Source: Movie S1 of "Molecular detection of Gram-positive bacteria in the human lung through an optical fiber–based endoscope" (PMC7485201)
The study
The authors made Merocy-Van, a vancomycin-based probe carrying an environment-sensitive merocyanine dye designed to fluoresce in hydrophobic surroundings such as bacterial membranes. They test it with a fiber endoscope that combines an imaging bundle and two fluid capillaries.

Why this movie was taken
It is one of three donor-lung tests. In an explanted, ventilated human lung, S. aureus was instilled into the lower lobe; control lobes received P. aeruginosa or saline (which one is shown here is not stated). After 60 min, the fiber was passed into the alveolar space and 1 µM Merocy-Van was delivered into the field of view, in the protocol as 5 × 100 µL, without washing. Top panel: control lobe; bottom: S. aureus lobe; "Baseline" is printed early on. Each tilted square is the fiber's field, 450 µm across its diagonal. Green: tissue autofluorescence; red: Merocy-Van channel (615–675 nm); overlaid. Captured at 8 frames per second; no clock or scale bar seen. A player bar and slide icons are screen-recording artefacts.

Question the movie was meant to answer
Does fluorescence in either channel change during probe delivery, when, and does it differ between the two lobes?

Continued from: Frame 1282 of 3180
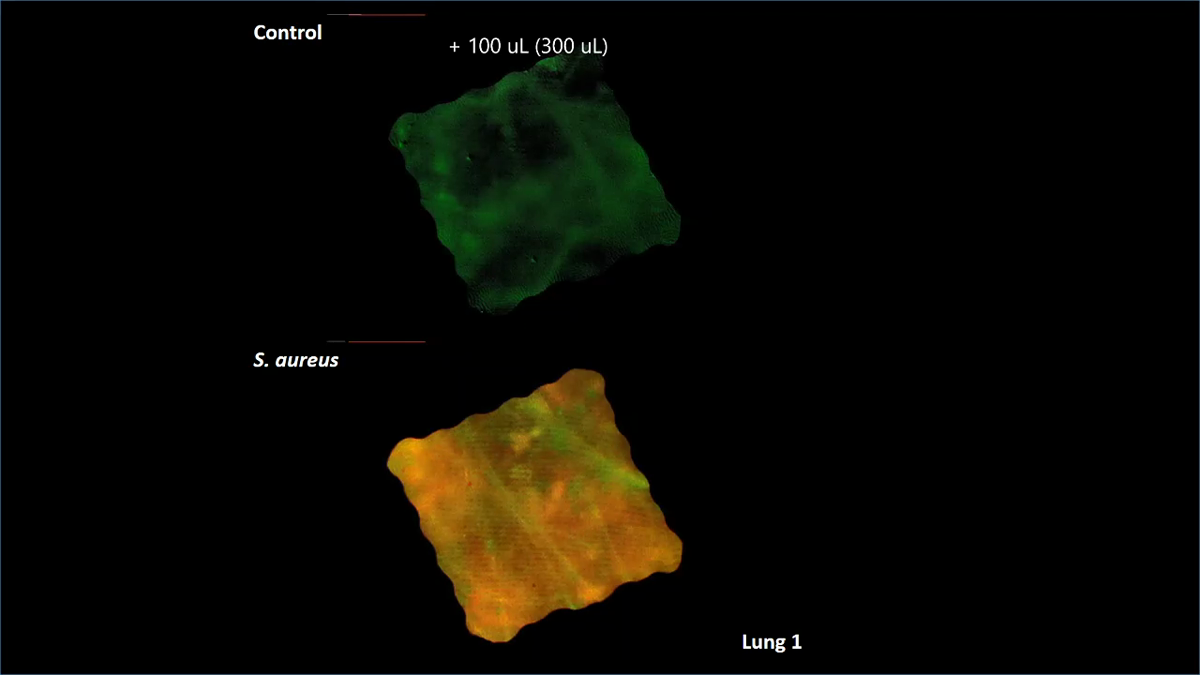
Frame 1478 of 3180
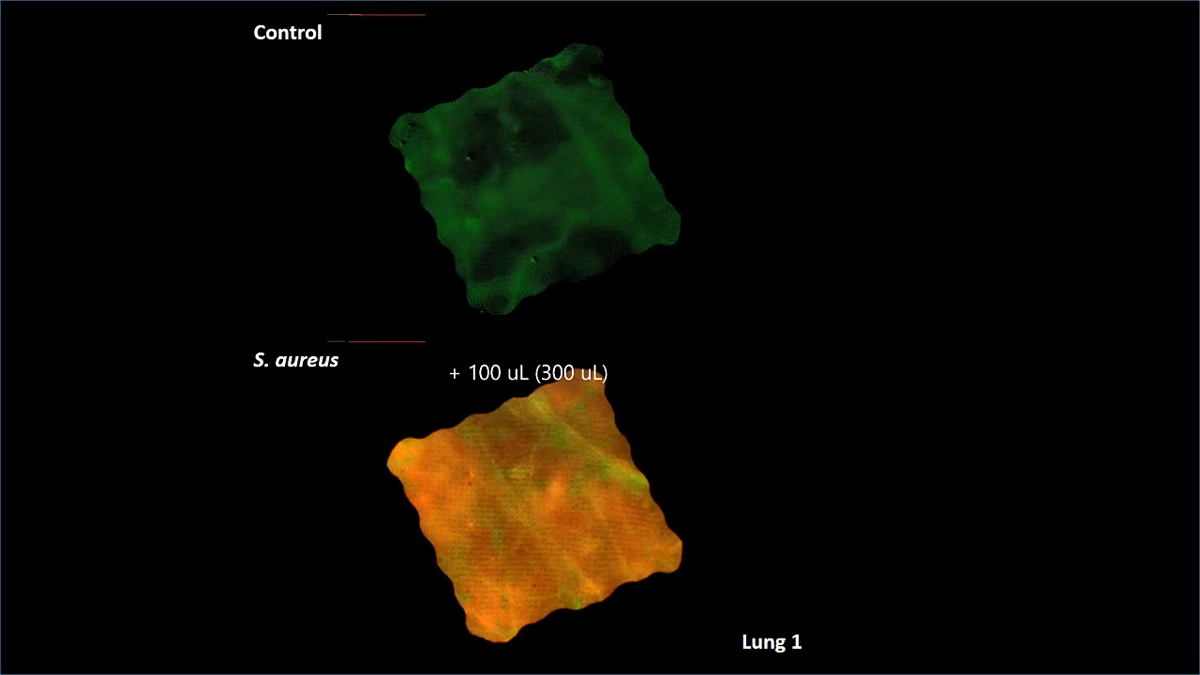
The S. aureus lobe takes up more Merocy-Van after its third dose is marked, while the control lobe, now at the same marked total, still shows no clear probe signal. Soon after the mark, the compact patch between the upper elastin strands vanished while the strands held position, so it was probably loose debris, mucus or a cell cluster carried off by fluid. The haze dimmed slightly at about the same time, as if fresh, weakly fluorescent fluid had displaced or diluted some of it.

The haze then climbed by about a fifth over roughly a hundred frames and began to slow. The Merocy-Van share rose, which fits added probe. The sequence of flush, brief dip and rise is what a delivered dose should produce. The gain is a little under half of that after the second dose: available hydrophobic sites may be filling, or less new dye may be reaching this spot. The display was not yet at its ceiling, so clipping does not explain the smaller gain.

The control's wall and dark spaces moved only slightly and one lower strand sharpened, so some tissue is in view without lighting up. Its dye exposure remains unverified.

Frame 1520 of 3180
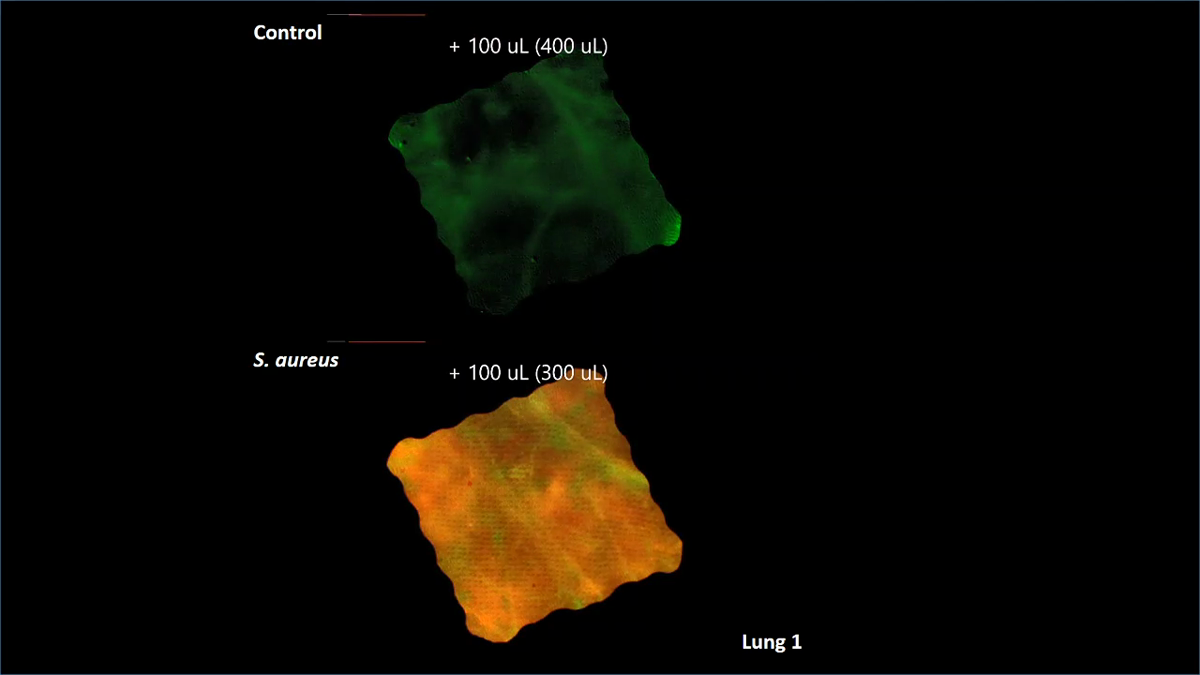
The control lobe's alveolar wall moves under its fourth marked dose, still without a clear Merocy-Van signal. The small shift just before the mark came in the gap between labels, together with bright areas at two corners, and is most likely a join to a new recording of the same site. After the 400 µL label appeared the tissue was nearly still; then the dark spaces widened and deepened, the tissue between them dimmed to about half, and the lower strand, previously kinked, straightened between two rounded spaces each roughly 100 µm across. That arrangement suggests a septum, with its elastin fibre, between two neighbouring air spaces. Their widening could come from instilled fluid or air pushing the wall off the tip, or from a ventilator breath stretching it.

The timing fits delivery but does not prove it, since similar movements occurred without a dose. The bright corners show only in the autofluorescence channel, so they are not evidence of probe.

The S. aureus lobe holds its Merocy-Van level with its strands in place, so the third-dose gain has largely levelled off. The lobes now differ greatly although the control has the higher marked dose, but less tissue touches its fiber.

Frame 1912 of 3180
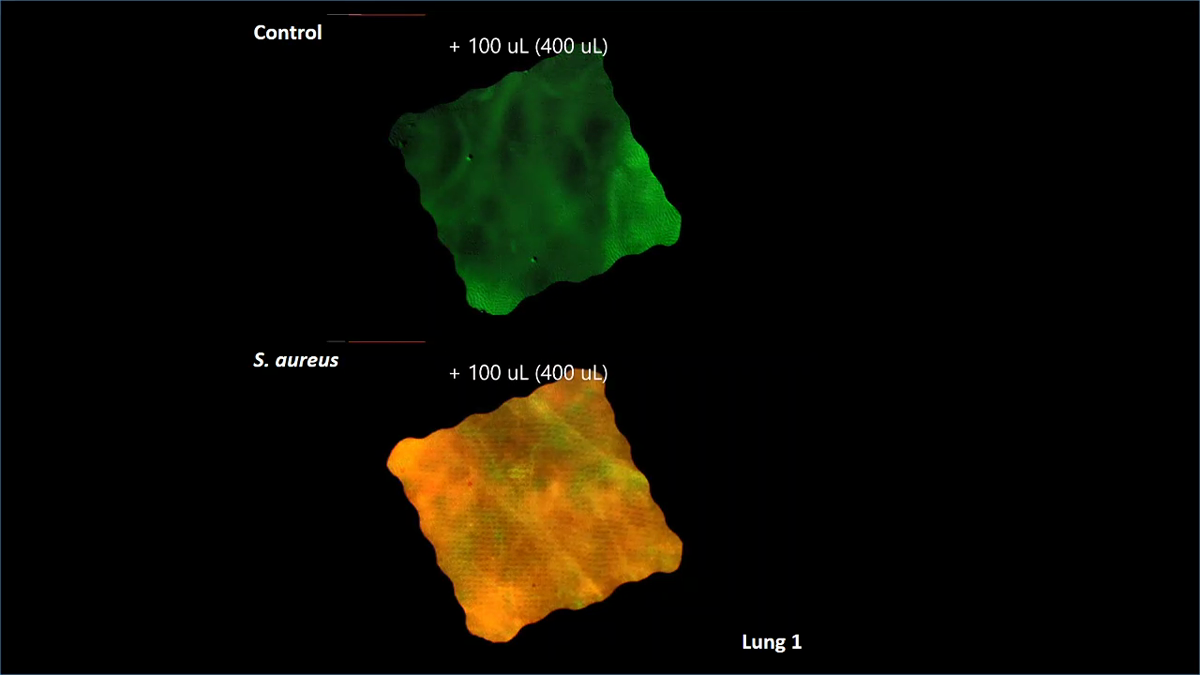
The control lobe's alveolar tissue comes back against the fiber at 400 µL and, for the first time, shows a little signal in the Merocy-Van channel. The thin strand bridging the two dark spaces bowed, swung aside and curled, and tiny spots about 5–13 µm across brightened in both channels on or near such mobile strands, then disappeared. They are probably probe caught in a loose fibre, mucus thread or cell, or brightly autofluorescent debris, and they hint that some dye reaches this site. The rest of the field stayed dark in that channel while autofluorescence rose, fell abruptly once and rose again. Rounded rims roughly 100 µm across, as of small air spaces or foam, appeared before blurred tissue with bright areas at two edges. Ventilation, fluid or tip movement could have caused this.

In the S. aureus lobe the elastin strands stayed put and the haze gained a few percent in both channels. Both then stepped up together just as the third-dose label cleared, most likely at a join to a new recording, so the step is not a response to the 400 µL mark. Only a small part of the field is at the display ceiling. No distinct fourth-dose response is visible yet.

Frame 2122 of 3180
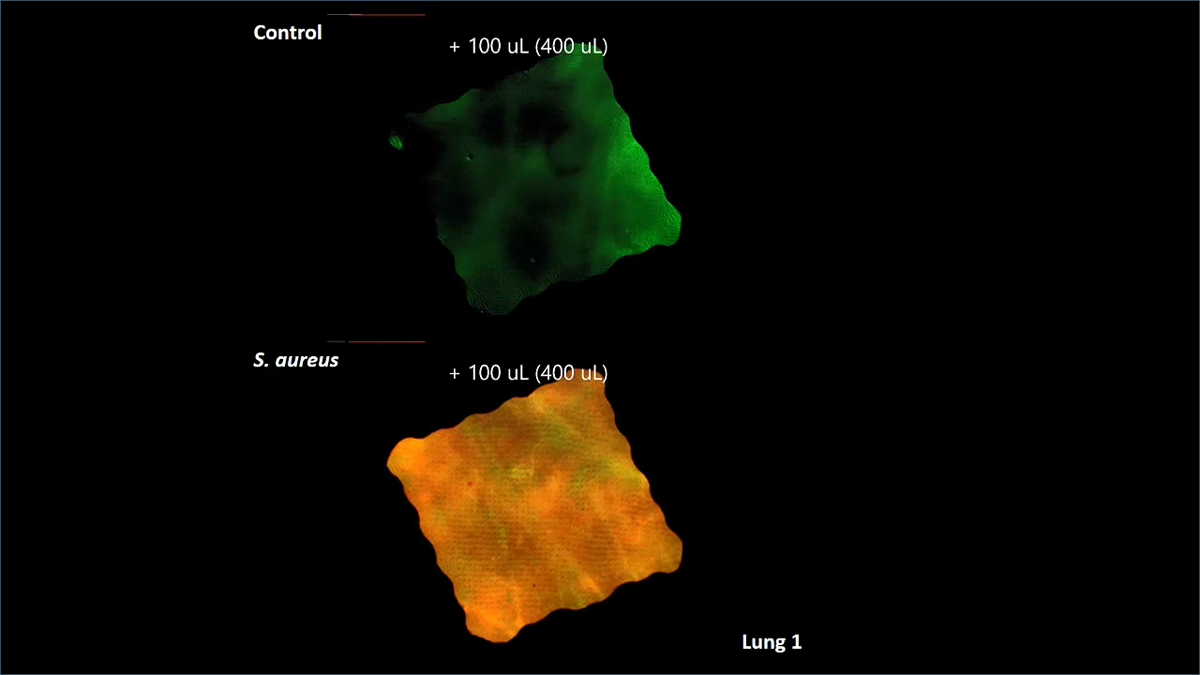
The control lobe's alveolar tissue moves off the fiber, presses back firmly and moves off again, without a clear Merocy-Van signal at any stage; the tiny spots seen earlier do not return. Autofluorescence first fell, then rose well above its starting level as crossing elastin-rich strands sharpened around a dim, roughly polygonal area over 100 µm across, probably an air space bounded by septa; it then dropped again, leaving rounded dark spaces. These two drops, and the one before them, began about 150 frames apart, so a ventilator breath is the likeliest cause. A rim about 80–90 µm wide persisted as tissue brightened around it, which suggests a bubble.

The close-contact phase is the strongest control view so far: autofluorescent matrix evidently does not produce probe signal by itself. Local dye exposure remains unverified.

The S. aureus lobe does respond after its fourth dose. Its haze dimmed by about 5%, then rose about 8% to just above its level before the dip, with the Merocy-Van share increasing while the main strands held position. This repeats the dip and rise of the third dose on a smaller scale, so fresh fluid probably diluted the haze before a modest further uptake.

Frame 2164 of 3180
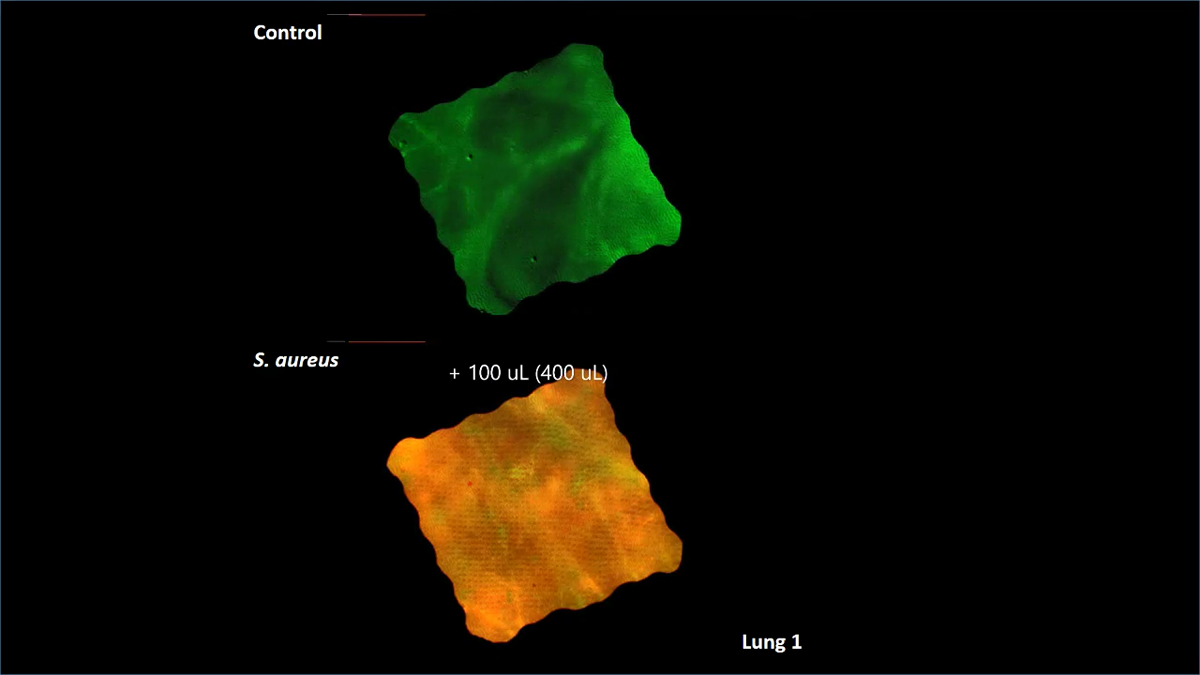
The control lobe's alveolar tissue is settling back against the fiber, again without a clear Merocy-Van signal. Its scattered dark spaces reorganised quickly into one sharply bounded oval, roughly 200 by 100 µm, close to the size of a human alveolus. The oval kept its outline while autofluorescence rose slowly around it, then its interior filled in and elastin-rich strands sharpened across the field, fastest at the end. This is probably an alveolar mouth or air space whose deeper wall came up to the tip, although a bubble thinning or being flooded could look similar.

A second inward movement after the earlier out-in-out sequence makes ventilation more plausible, but fluid or hand movement remains possible. It also gives another close-contact view in which the matrix does not produce probe signal. The control's 400 µL label has gone, but no fifth dose is marked.

The S. aureus lobe's strands and Merocy-Van plateau are unchanged, so the control's movement is local to its site.

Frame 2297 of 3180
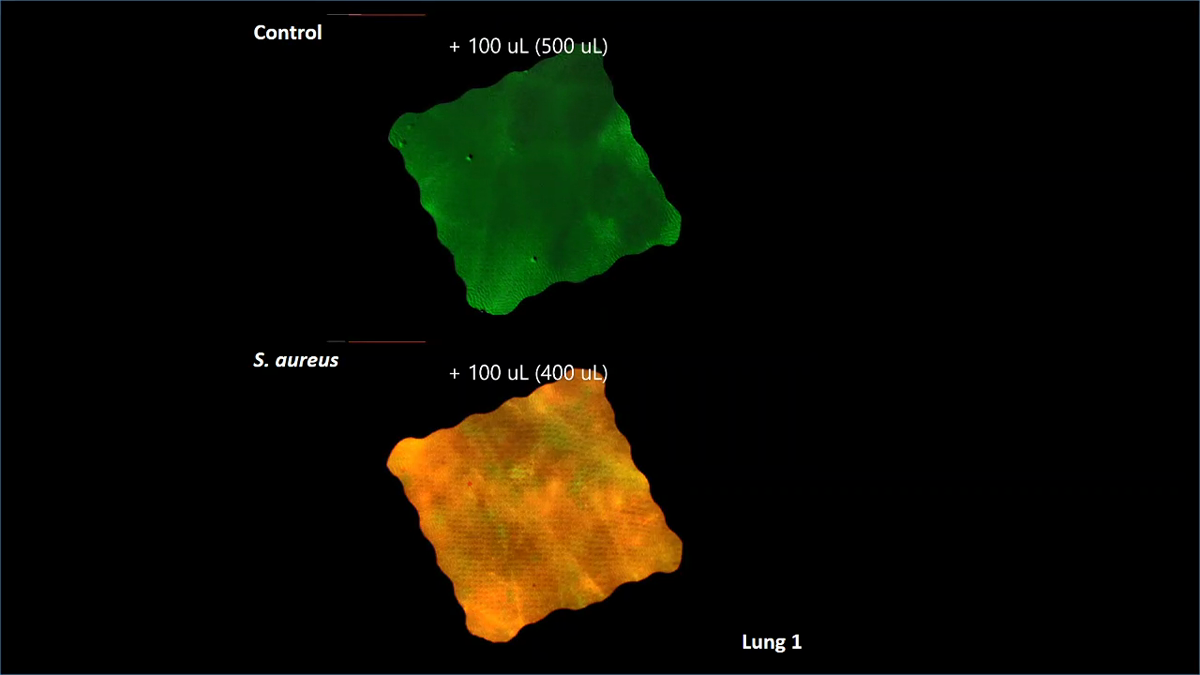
The control lobe reaches the protocol's full 500 µL and still shows no clear Merocy-Van signal. As the 400 µL label gave way, its close-contact view was replaced at once by a dim one, darkest at one corner; this is most likely a join to a new recording, so the tissue was not seen leaving the fiber. Within the new recording the tissue pressed back, with crossing elastin-rich strands sharp between oval dark spaces, before these features dissolved into a nearly even haze that has barely changed since.

Fluid probably now separates the wall from the tip: wide-field fibers blur tissue lying slightly deeper, whereas air would more likely leave dark, sharply rimmed spaces. If that fluid carries dye, its lack of signal fits Merocy-Van being dim in water, but dye delivery here remains unverified. The quiet stretch is still shorter than the roughly 150 frames between the earlier drops, so it does not speak against ventilation.

The S. aureus lobe, at 400 µL, keeps brightening slowly in both channels, its strands in place and only slightly clearer near one edge. The difference between lobes therefore persists despite the control's higher marked dose.

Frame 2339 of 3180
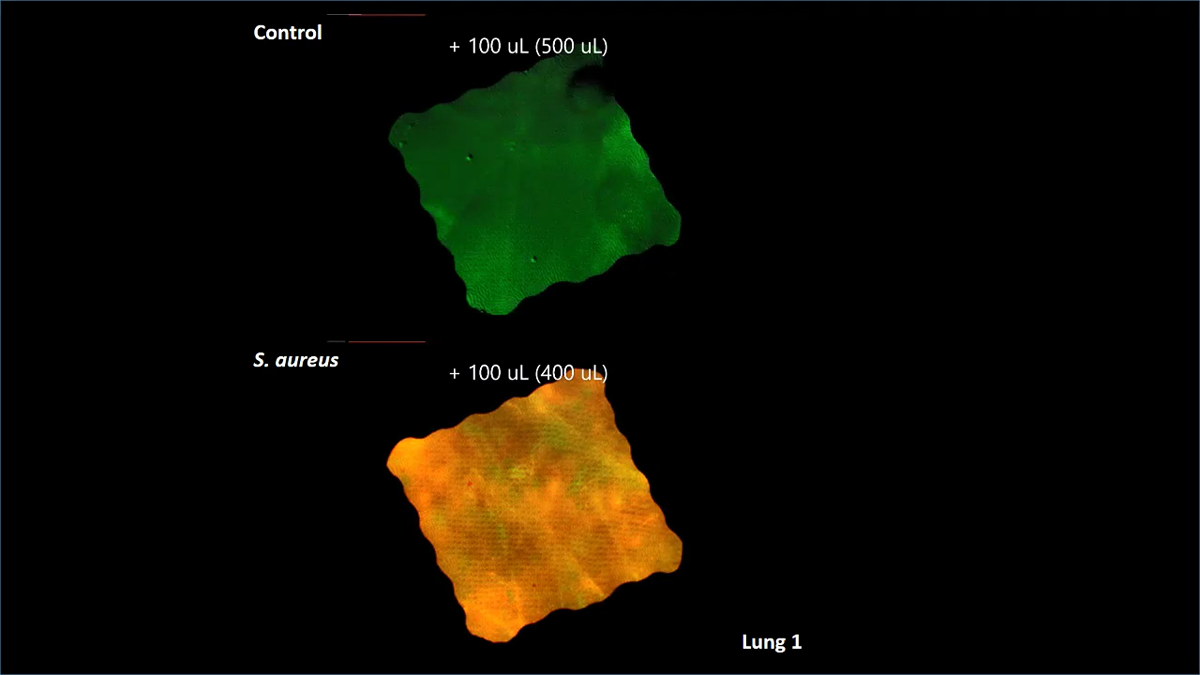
The control lobe's tissue goes through another loss and return of autofluorescence, again without a clear Merocy-Van signal. The even haze faded within a few frames, leaving faint crossing strands, probably elastin, while the brighter patches near one side stayed in place. The haze then recovered slowly and finally rose sharply, hiding most of the strands again. A small dark space, roughly 60 µm wide, opened at one corner beside a fainter rounded outline, probably bubbles or small air spaces.

Strands that become clearer as the haze fades suggest that much of the haze comes from out-of-focus tissue, or from autofluorescent fluid, rather than from the strands themselves. This makes my earlier fluid-gap explanation less certain: tissue behind a septum may instead be moving away and returning. A breath could do this, as could fluid flow.

The S. aureus lobe's strands and Merocy-Van plateau are unchanged, so the difference between lobes persists.

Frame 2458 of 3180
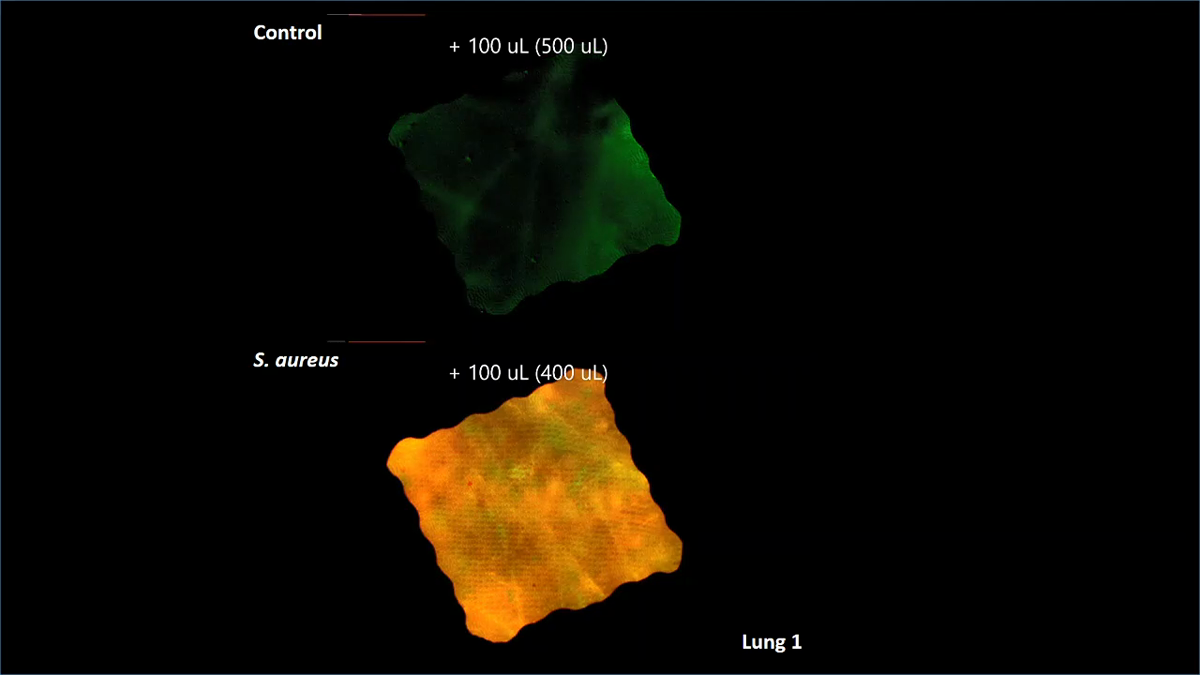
The control lobe repeats its loss of background autofluorescence, and no clear Merocy-Van signal is uncovered. The haze held nearly steady for most of the interval while crossing strands, probably elastin, became slightly clearer. It then dropped abruptly at the end, leaving those strands faint but in place beside a brighter patch along one side.

Because the same strands survive both losses, a thin septum probably stays near the fiber while deeper tissue or autofluorescent fluid moves away behind it. This supports the revised view in my last note over a simple fluid gap at the tip. The drop came about 150 frames after the last one, with no new dose marked, and the drops under the fourth dose had the same spacing. That regularity makes ventilation the likeliest cause. With so little autofluorescence left to mask it, even weak probe signal on these strands should be easier to see, but local dye exposure remains unverified.

The S. aureus lobe's strands are unchanged, and its Merocy-Van signal has continued to creep up, by only a few percent.

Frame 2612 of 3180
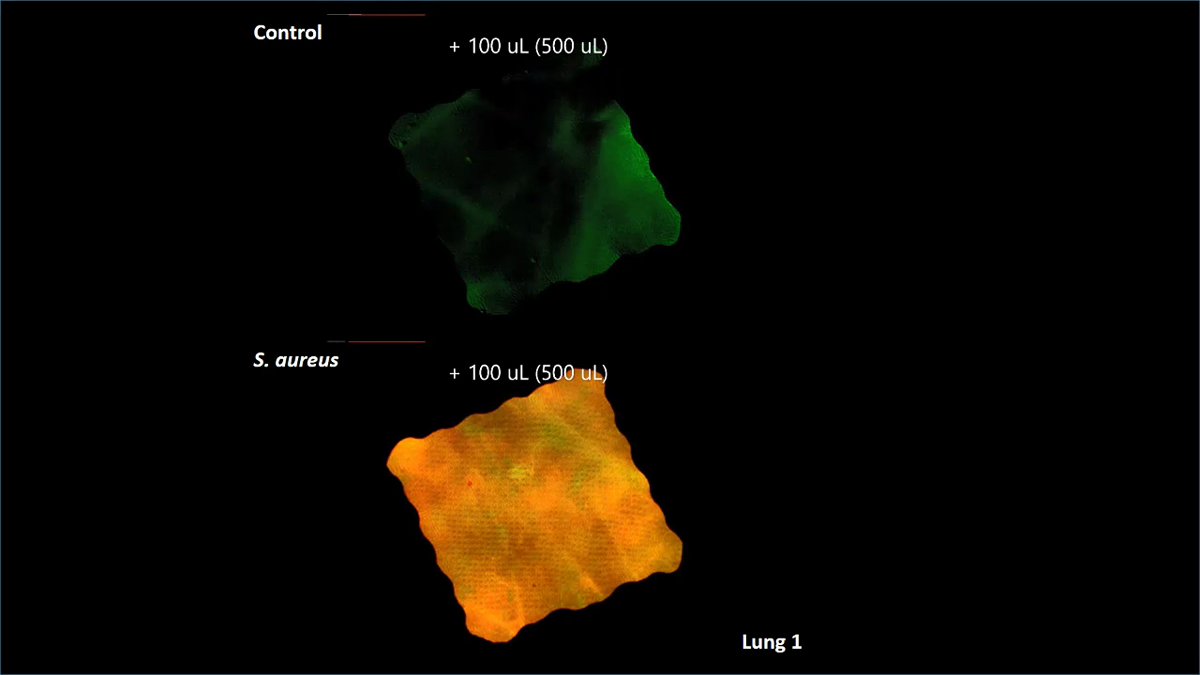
The S. aureus lobe is marked with the full 500 µL. As the 400 µL label left, both channels stepped up a few percent at once, most likely where a new recording was joined on, so that gain was not witnessed. Within the new recording the haze dimmed by about 6% soon after the mark, then began to recover while its Merocy-Van share rose and the strands stayed in place. This is the same dip and rise seen after the third and fourth doses, and probably means fresh fluid diluting the haze before some uptake, but the recovery so far only restores the earlier level. Available hydrophobic sites may be nearly full; only about a twentieth of the field is at the display ceiling.

The control lobe's tissue returns and withdraws once more. Autofluorescence climbed as two rounded dark spaces, roughly 100 and 65 µm across, appeared, probably small air spaces or bubbles. It held nearly steady, then fell abruptly to the same faint strands. This third drop follows the last at the same spacing, roughly 150 frames, with no new control dose. Such repetition makes ventilation the likeliest cause. Inflation probably thins the tissue in view; deflation packs it back.

No clear probe signal appears in either phase, so the lobes still differ at equal marked dose, with control exposure unverified.

